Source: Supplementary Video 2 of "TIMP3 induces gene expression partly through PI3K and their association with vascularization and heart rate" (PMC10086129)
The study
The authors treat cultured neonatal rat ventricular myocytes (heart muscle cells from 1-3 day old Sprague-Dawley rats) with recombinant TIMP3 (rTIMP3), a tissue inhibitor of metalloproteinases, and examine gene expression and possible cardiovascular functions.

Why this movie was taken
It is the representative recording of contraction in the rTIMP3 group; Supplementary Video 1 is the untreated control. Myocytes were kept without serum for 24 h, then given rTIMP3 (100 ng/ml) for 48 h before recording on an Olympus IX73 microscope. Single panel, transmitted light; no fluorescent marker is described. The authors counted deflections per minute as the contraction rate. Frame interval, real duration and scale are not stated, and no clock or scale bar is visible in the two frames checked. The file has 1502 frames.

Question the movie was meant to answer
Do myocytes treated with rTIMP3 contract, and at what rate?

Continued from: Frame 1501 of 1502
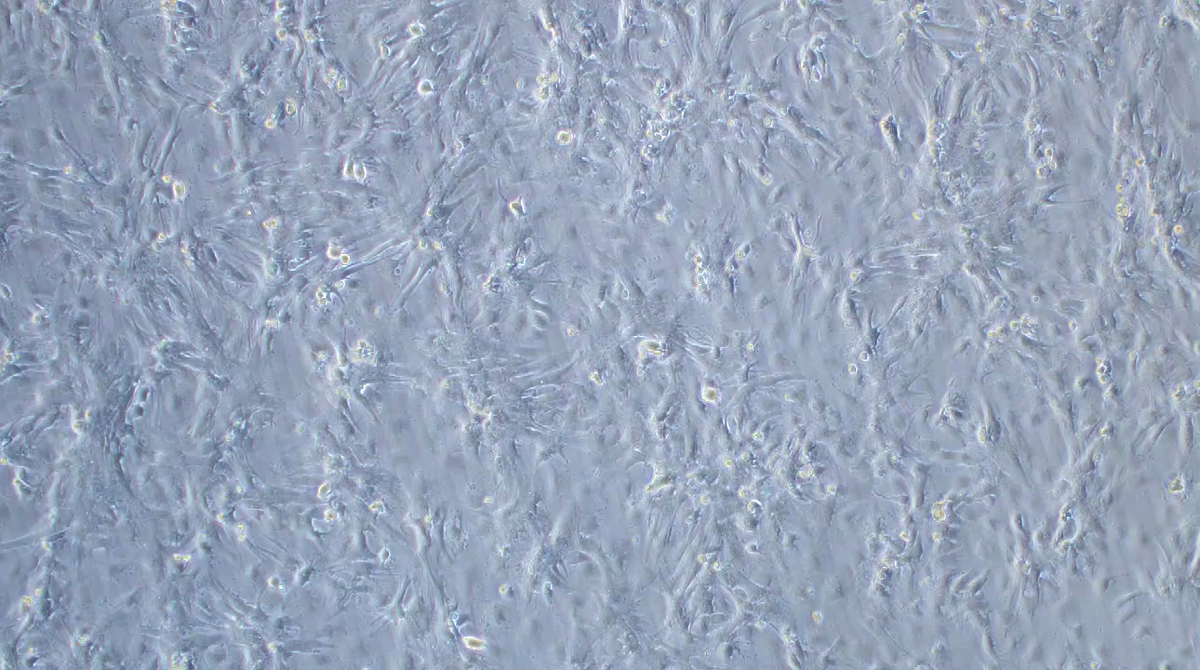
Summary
Neonatal rat ventricular myocytes form a connected-looking sheet in which elongated cells converge on knots, with flatter myocytes or fibroblasts between them. After 48 h of rTIMP3 the sheet contracts, but in pieces. At some 50 places, single cells or small groups shorten by a fraction of a cell width, draw their surroundings inward and recoil, staying shortened for about 20 to 25 frames at half height. Roughly 350 such twitches can be followed. Usually less than one part in a hundred of the field moves at once.

The places keep separate rhythms. The star-shaped knot contracts about every 48 frames, the arched strand about every 62, a cell near a chain of rounded bodies about every 98, and others every 140 to 240 or only once. Their coincidences are no more than chance until frames 1415 to 1475, when about fourteen places on one side contract nearly together, several for the first time. The cells relax fully between beats and show no visible creep, detachment or progressive contracture. Texture jumps about every 250 frames are image refreshes.

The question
Yes, the treated myocytes contract. There is no single rate: individual places give from one to about 33 contractions in this file, and the missing real duration prevents conversion to beats per minute. In the authors' control recording, which has the same number of frames, about 17 beats move 70 to 80 per cent of the field together, on average 88 frames apart. The treated field therefore differs most in coordination; some of its cells beat faster than the control sheet and many slower. These are single recordings of different fields, so the difference cannot be assigned to rTIMP3 without replicates and matched density. How the authors chose the cells to count could strongly affect their rate in such an uncoordinated sheet.

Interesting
1. Neighbouring groups keep different periods although cells run between them, which suggests poor electrical coupling. In other neonatal rat cultures, lower connexin-43 is proposed to uncouple cells and reveal their own rhythms [PMC4452796], and touching rat myocytes can synchronise within 90 minutes [PMC517946]. Uncoupling here is an inference: patchy myocyte density or fibroblasts could give the same picture. Connexin-43, troponin and vimentin staining, dye transfer and voltage imaging in treated and control dishes would separate these.

2. The regional beat recruits cells that were otherwise still, so they were excitable but unpaced. A cell with its own slow rhythm moves first and may have triggered it, but one event cannot prove this. Wide-field calcium or voltage imaging, with point stimulation at that cell, would test it.

3. The local twitches could come from membrane pacemaker currents or from rhythmic calcium release by the sarcoplasmic reticulum; both are proposed to drive beating in neonatal myocytes [PMC5017731]. The movie cannot tell them apart. Calcium imaging with block of the funny current or of ryanodine receptors would help. Some rounded bodies move with the twitches, so they are attached to beating cells or are themselves beating; viability and troponin staining would show which.

